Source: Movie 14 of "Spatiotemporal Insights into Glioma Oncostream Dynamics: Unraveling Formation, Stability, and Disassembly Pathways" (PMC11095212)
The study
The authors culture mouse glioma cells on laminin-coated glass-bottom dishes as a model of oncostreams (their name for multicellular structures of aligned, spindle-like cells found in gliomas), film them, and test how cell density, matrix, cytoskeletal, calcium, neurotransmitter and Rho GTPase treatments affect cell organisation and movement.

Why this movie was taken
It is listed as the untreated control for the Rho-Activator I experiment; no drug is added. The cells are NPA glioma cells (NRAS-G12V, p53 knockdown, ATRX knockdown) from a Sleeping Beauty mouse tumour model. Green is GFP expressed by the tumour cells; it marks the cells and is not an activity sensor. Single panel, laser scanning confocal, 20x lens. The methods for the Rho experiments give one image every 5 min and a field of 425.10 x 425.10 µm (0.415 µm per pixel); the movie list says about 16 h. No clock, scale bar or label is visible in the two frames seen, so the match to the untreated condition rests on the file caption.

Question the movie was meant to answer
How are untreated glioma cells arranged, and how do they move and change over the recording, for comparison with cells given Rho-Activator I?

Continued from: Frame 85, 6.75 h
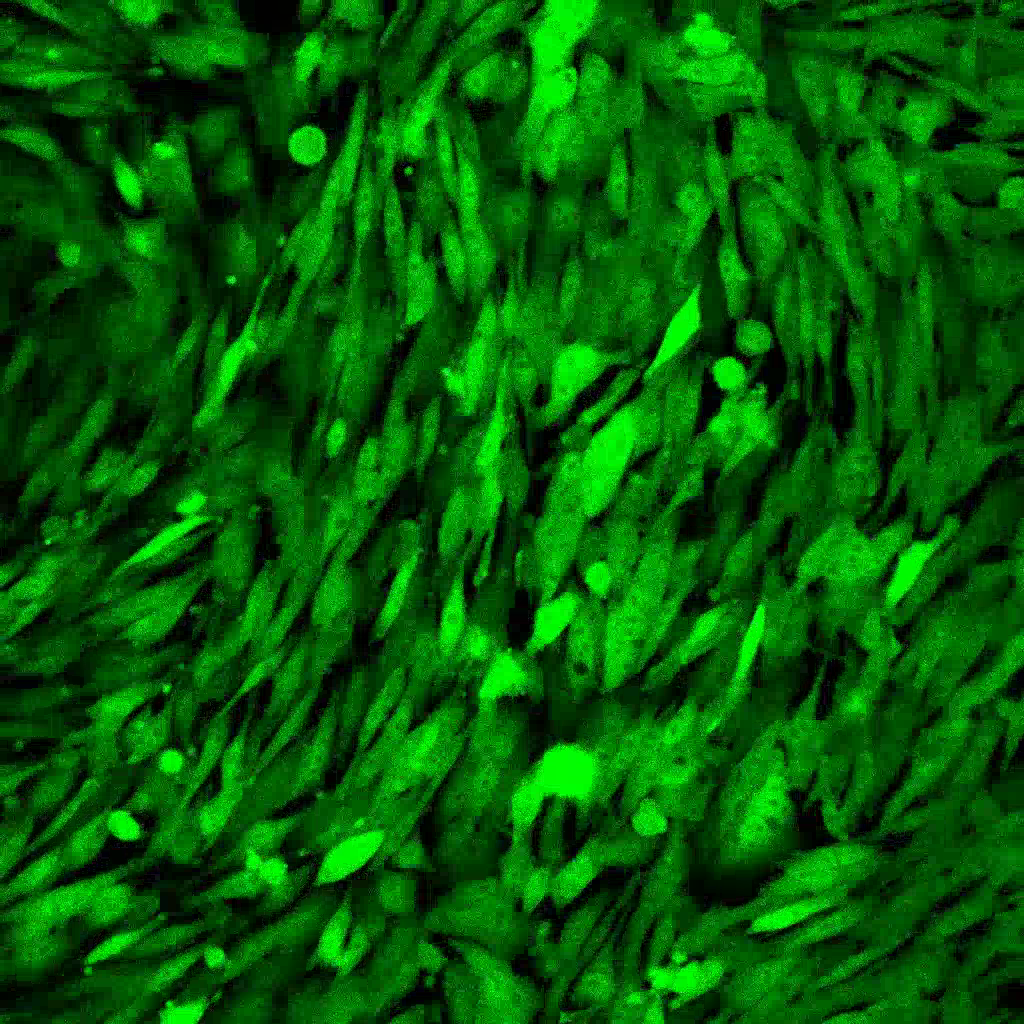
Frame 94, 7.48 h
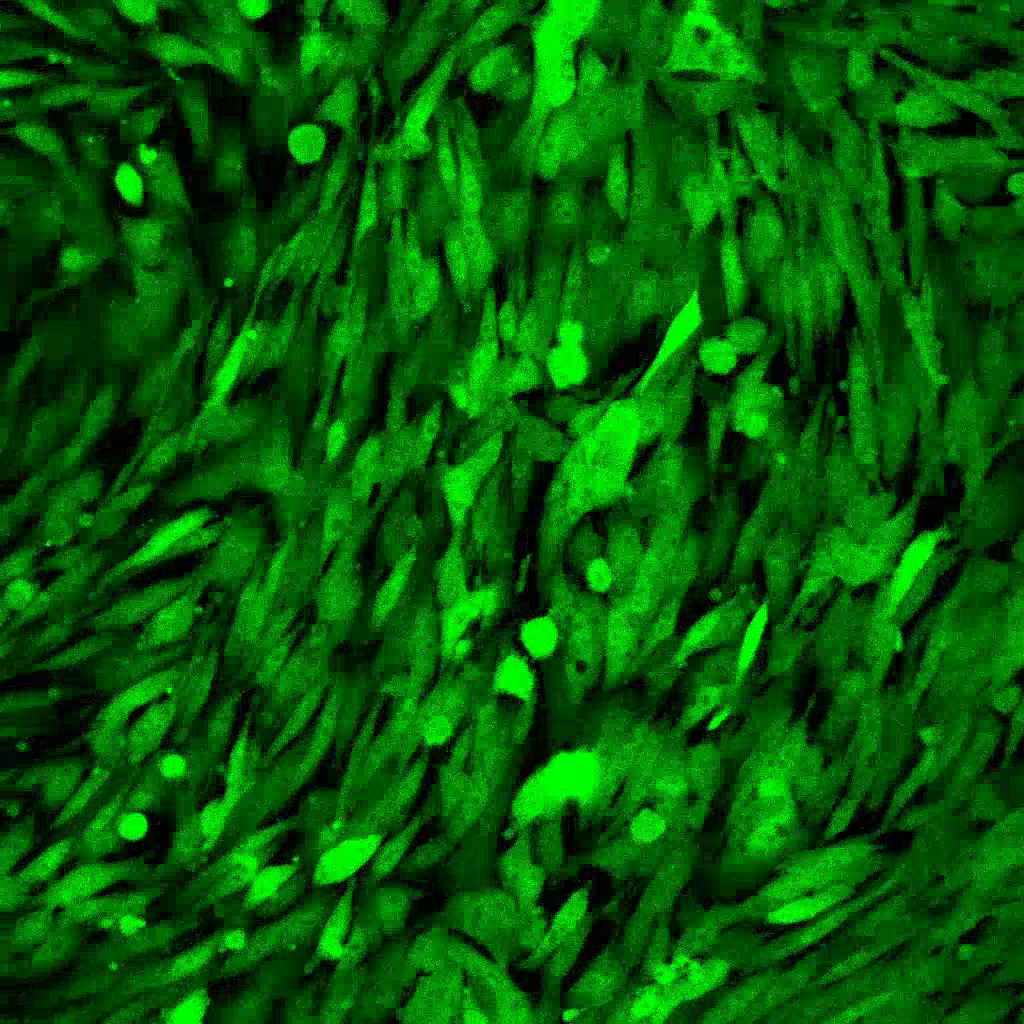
Several cells in the centre lose their grip on laminin and round up while the sheet around them stays aligned. A broad tapered cell above the broad bright central cell keeps its tail until about 7.0 h, then is a compact body with a smaller lobe by 7.16 h. Two bodies this soon, and so unequal, suggest a large cortical bleb or an overlapping neighbour rather than division. In the lower-central cluster, the cell that had re-stretched becomes spherical again by about 7.24-7.40 h, and small blebs appear on its triangular neighbour. Actomyosin tension exceeding adhesion would explain both; mitotic entry or early death remain possible.

The largest round cell acquires a close companion: the tapered neighbour under its lower-left side draws up into a short body by about 7.0 h and then presses against it, so the pair looks oblique while the round cell itself keeps its shape. Near the lower left, the cluster I called possibly apoptotic appears to smooth into a spindle by 6.91 h, which weakens that reading, but another group of small bright balls buds beside a broad cell from about 7.0 h. The slender right-hand spindle shortens as its tail thins and seems to detach. The two upper-right spheres persist undivided.

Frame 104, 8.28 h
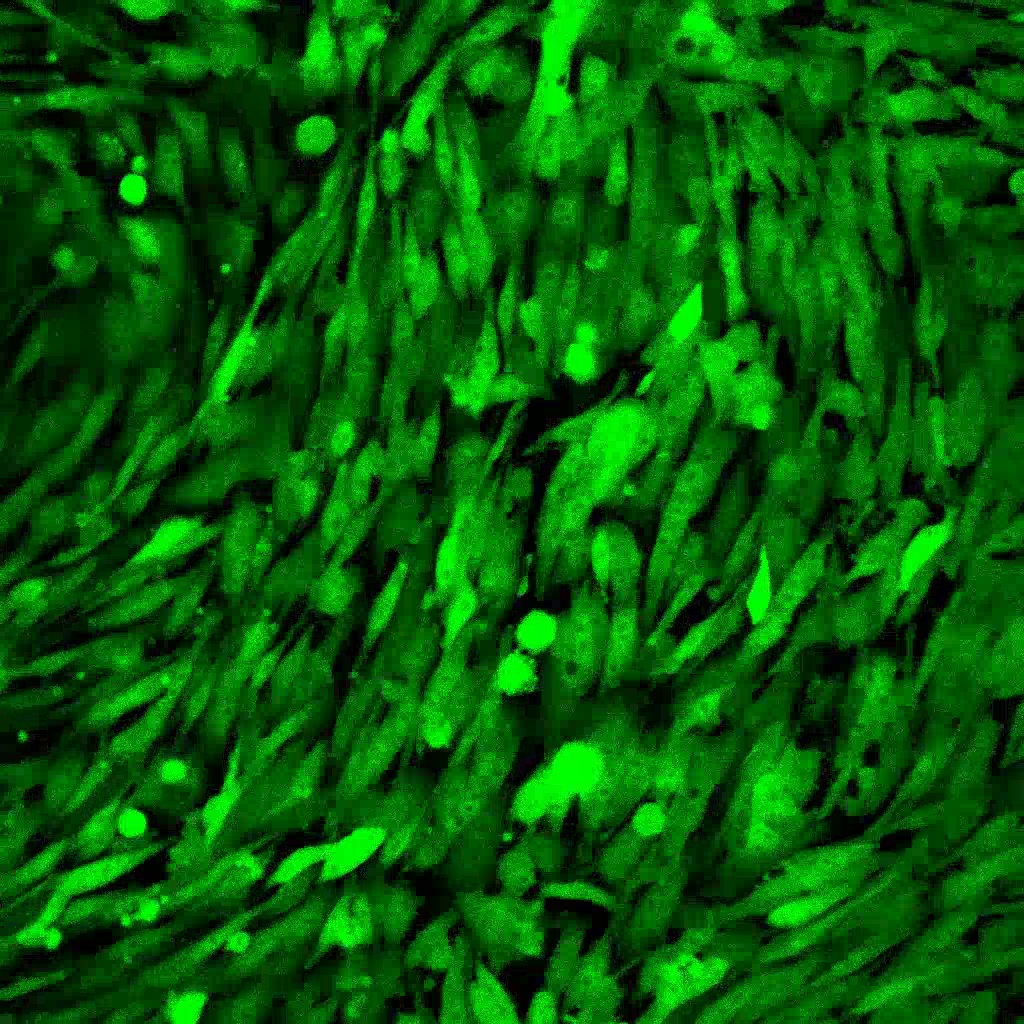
Cells are trading a broad grip on laminin for narrower or rounder shapes while the sheet keeps its axis. Right of centre, a fan-shaped cell narrows, turns briefly knobbly near 7.72 h, and appears to become a spindle along the shared axis by 7.88 h. Side-edge retraction, perhaps guided by crowded neighbours, could restore local alignment this way.

In the lower-central cluster, the triangular cell rounds by 7.88 h and is fringed with small blebs, so cortical contraction has probably overcome adhesion; early death is possible. Its smooth neighbour stays undivided for about an hour, so a brief mitosis looks less likely. Above them, a small round cell flattens into an oval, probably re-adhering.

The bright central spindle draws in its tail, leaving a small remnant, and the slender right-hand spindle shortens. The upper-right spheres lose their smooth outlines in a knobbly clump, perhaps re-spreading. The two-lobed central cell persists, which argues against my large-bleb reading, since blebs usually retract within minutes.

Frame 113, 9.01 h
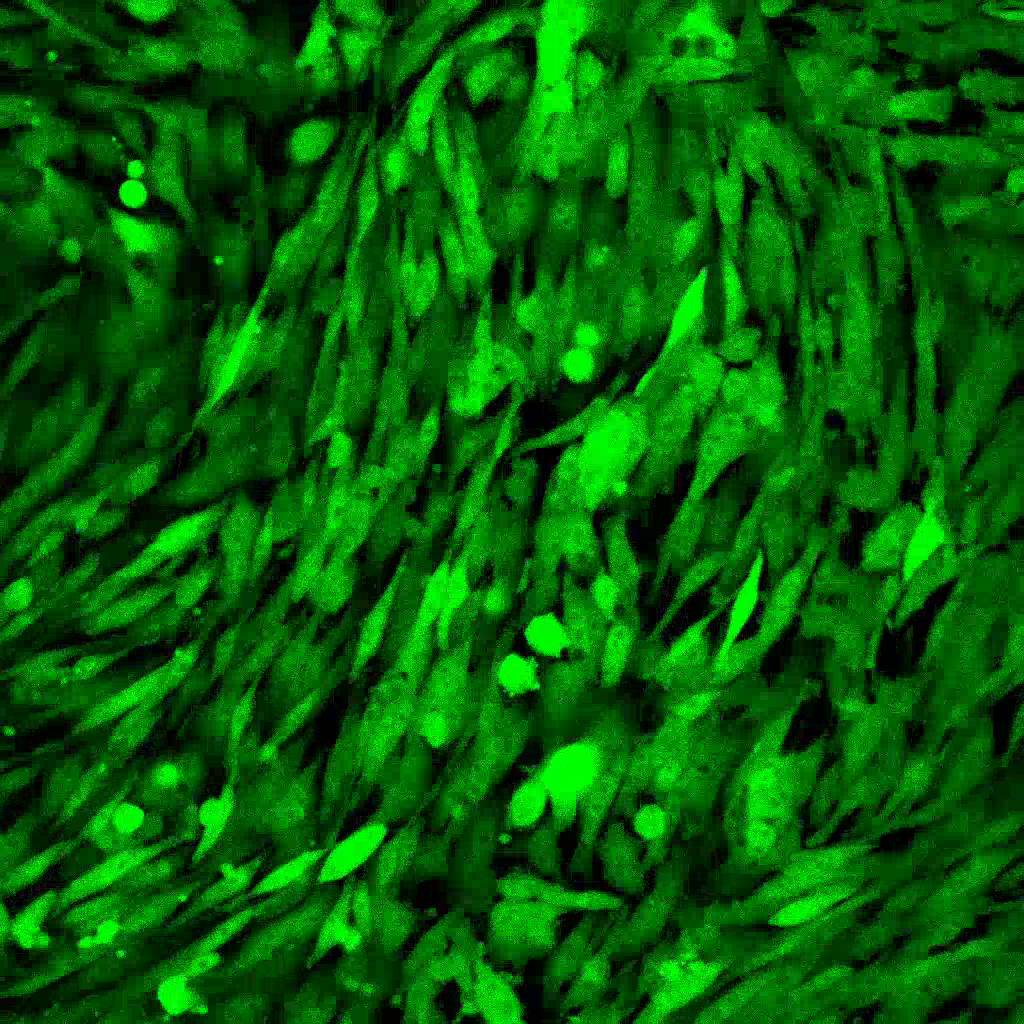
Cells are rebuilding traction after rounding, so re-spreading outweighs new rounding while the sheet keeps its axis. In the lower-central cluster, the smooth sphere grows a point by 8.52 h and is angular by 8.68 h without dividing, so reversible loss of adhesion fits better than mitosis; its blebbing partner stays contracted. The upper-right clump opens into broader, dimmer cells, which supports re-spreading there, and a round upper-left cell flattens into an oval.

Crawling cells re-extend too. The slender right-hand spindle regrows a tapered lower process by 8.68 h, and the bright central spindle lengthens down the axis to where its supposed remnant lay, so that piece may have been a tail still attached. Actin protrusion along the shared axis probably drives both.

The largest round cell and the smaller neighbour pressed against it become clearly outlined from about 8.68 h as that neighbour rounds into an oval, so they are two cells in contact rather than one dividing. The two-lobed central cell likewise resolves into two unequal spheres, favouring two separate cells.

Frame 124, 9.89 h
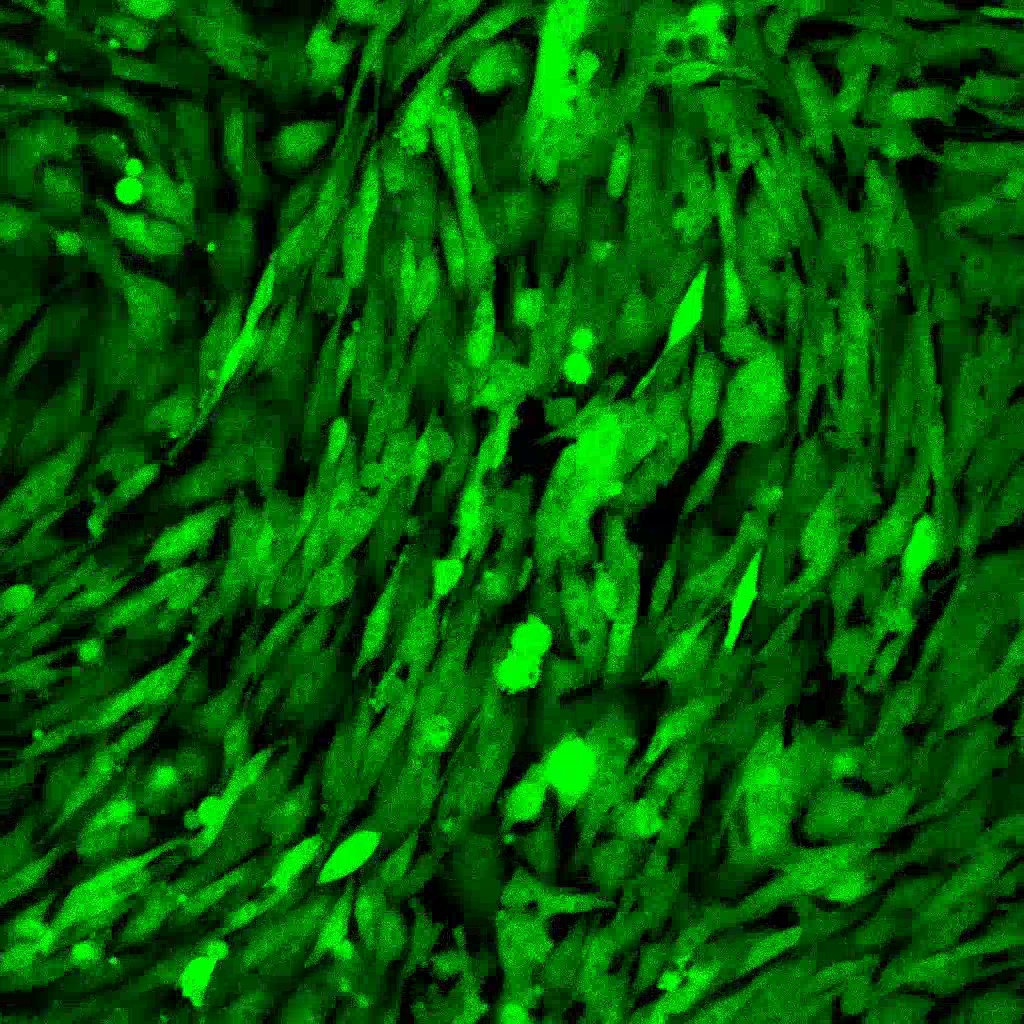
Cells around the centre let go of neighbours and laminin while others re-spread, so the sheet repacks without losing its axis. To the right of the broad bright central cell, a gap widens markedly by 9.49 h and stays open, with the tapered cell on its far side keeping its long tail. Adhesion to neighbours there may have failed faster than adjacent cells could crawl in. The broad cell holds its sideways process until about 9.73 h, then loses it by 9.89 h, a quick withdrawal that suggests release of a tethered tip under actomyosin tension.

In the lower-central cluster, the two contracted cells come into contact by about 9.25 h and remain pressed together, small blebs fringing the lower one. The upper cell loses its angular outline, so the re-spreading I described did not hold.

Near the lower left, the group of small bright balls becomes a single smooth sphere at 9.25 h, so those balls were probably surface blebs rather than loose fragments. The round cell there whose two halves had rejoined flattens and dims by 9.89 h, as does the one right of the largest round cell from about 9.49 h; both probably re-adhere, though either could have left focus. The largest round cell and its neighbour stay together.

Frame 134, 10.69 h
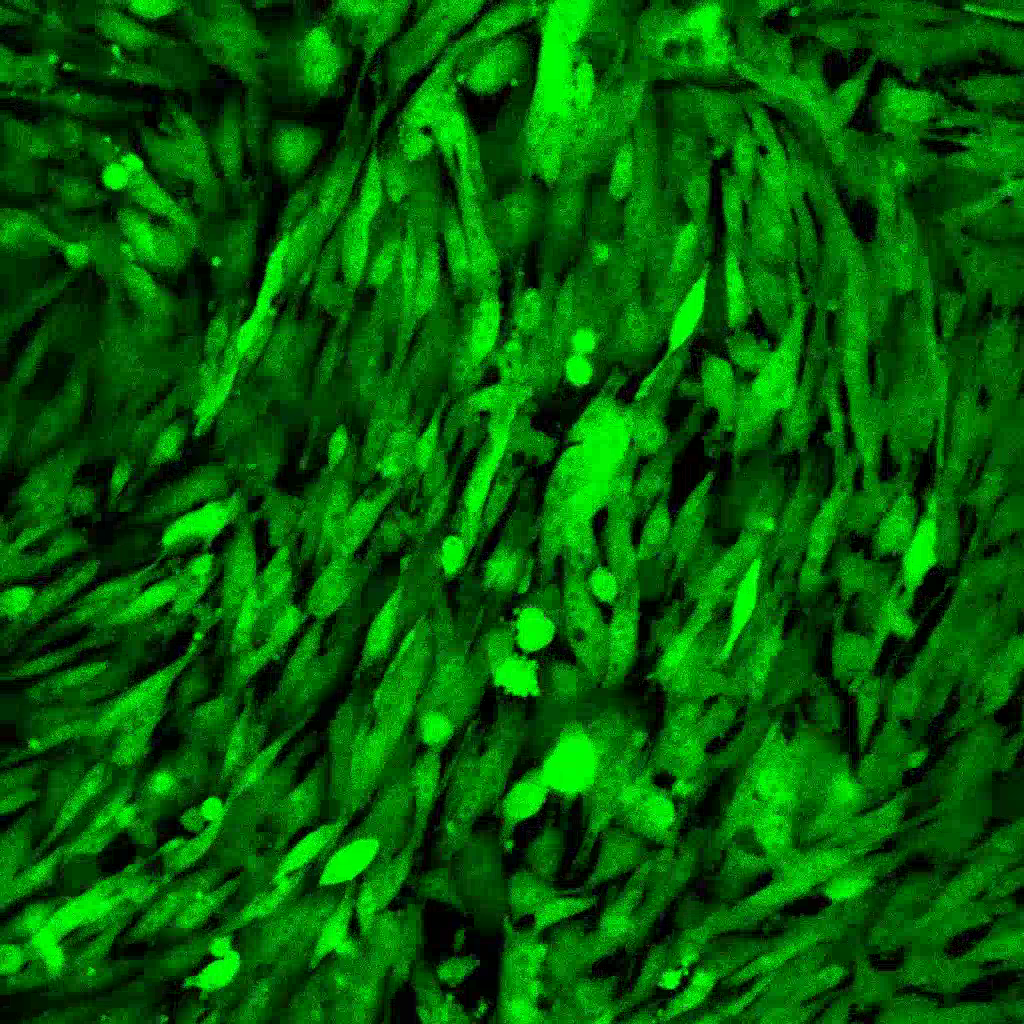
Cells pull back and neighbours crawl in within the same local area, so space moves through the sheet rather than being lost or gained. Right of the broad central cell, spindles fill most of the lower gap by about 10.13 h. The tapered cell beyond it loses its tail by about 10.29 h, and a new gap opens higher up, partly closing by 10.69 h. Tail release under actomyosin tension probably opened it, while crawling neighbours closed the first.

Rounding resumes too. A small cell below the broad one becomes a compact, brighter oval, and one left of the largest round cell becomes a sphere from about 10.29 h; adhesion loss or mitotic entry could explain either, and neither divides. The cell right of the largest one is round again, so the flattening I inferred was temporary, or it had left focus.

The two contracted lower-central cells separate by 10.69 h, the upper fringed with blebs and the lower jagged. Cortical contraction persists without visible re-spreading, making early death somewhat more plausible.

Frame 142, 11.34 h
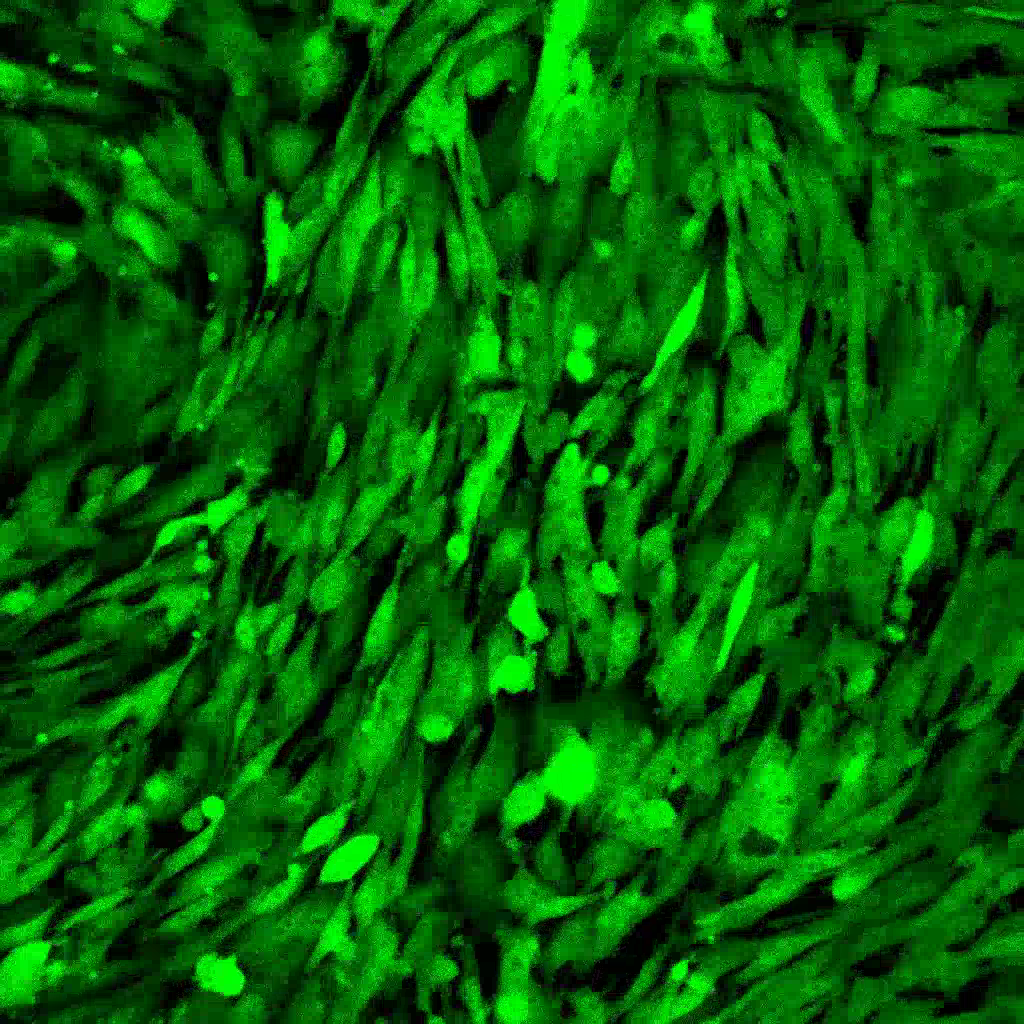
Contraction frees some cells abruptly while the sheet around them stays aligned. The broad central cell keeps its spread body until about 11.02 h, collapses to a compact mass at its upper end by 11.10 h, and is gone by 11.26 h. It leaves a small round body and exposes a dimmer tapered cell, so it had been lying over neighbours. Actomyosin contraction after adhesion loss, followed by detachment, fits best; lysis or movement out of focus is possible.

The long upper-left spindle gives a viable version of the same process. It withdraws its lower end from about 11.10 h and gathers into a compact body whose centre has shifted roughly 40 µm up the axis, probably by trailing-end release. A right-hand spindle also shortens, leaving small bodies that may be severed tail.

In the lower-central pair, the upper blebbing cell becomes angular by 10.93 h, then extends a point along the axis. This weakens my early-death reading for that cell; its partner remains contracted.

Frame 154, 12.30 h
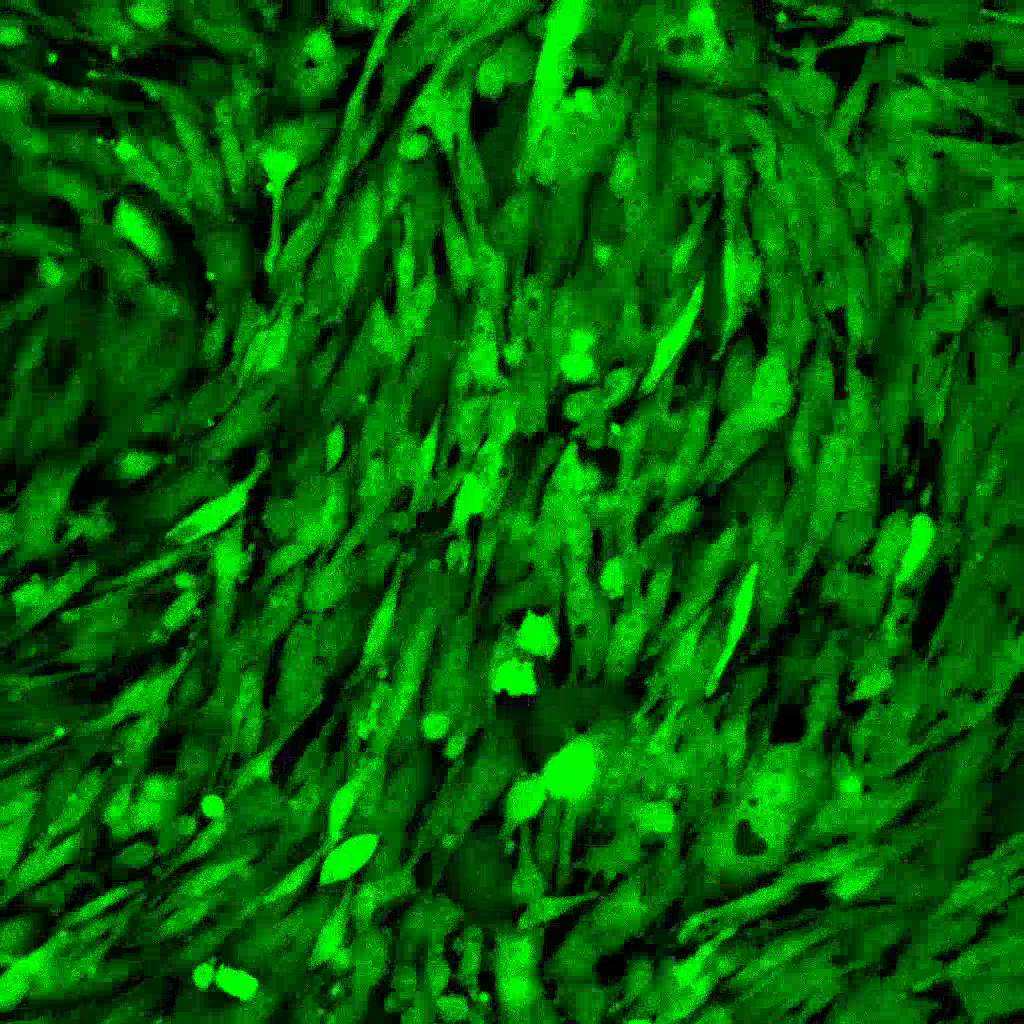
Cells that had contracted now rebuild processes along the shared axis, though not all hold them. The upper-left cell stays compact until 11.66 h, its lower end still withdrawing, then extends a thin process back down the axis by 12.14 h while its body ends up about 30 µm further up. Because the lower tip regains ground, this is probably new protrusion rather than only stretched tail. A bent spindle left of centre grows its upper tip from about 11.82 h and straightens, probably as fresh adhesion lets contraction pull it taut.

Where the broad central cell collapsed, the single small body gives way from 11.42 h to several small bright balls beside a larger rounded mass, which fade from the gap by about 12.2 h. That makes death with fragmentation more likely than simple detachment.

In the lower-central pair, the upper cell keeps its elongated outline until 12.14 h, then becomes a compact, jagged mass by 12.30 h, so the recovery I described has not held. Near the lower-left edge, a lumpy cell lengthens before two unequal bodies appear; cortical instability or an overlapping neighbour fits better than ordinary division. The largest round cell persists beside its smaller neighbour.

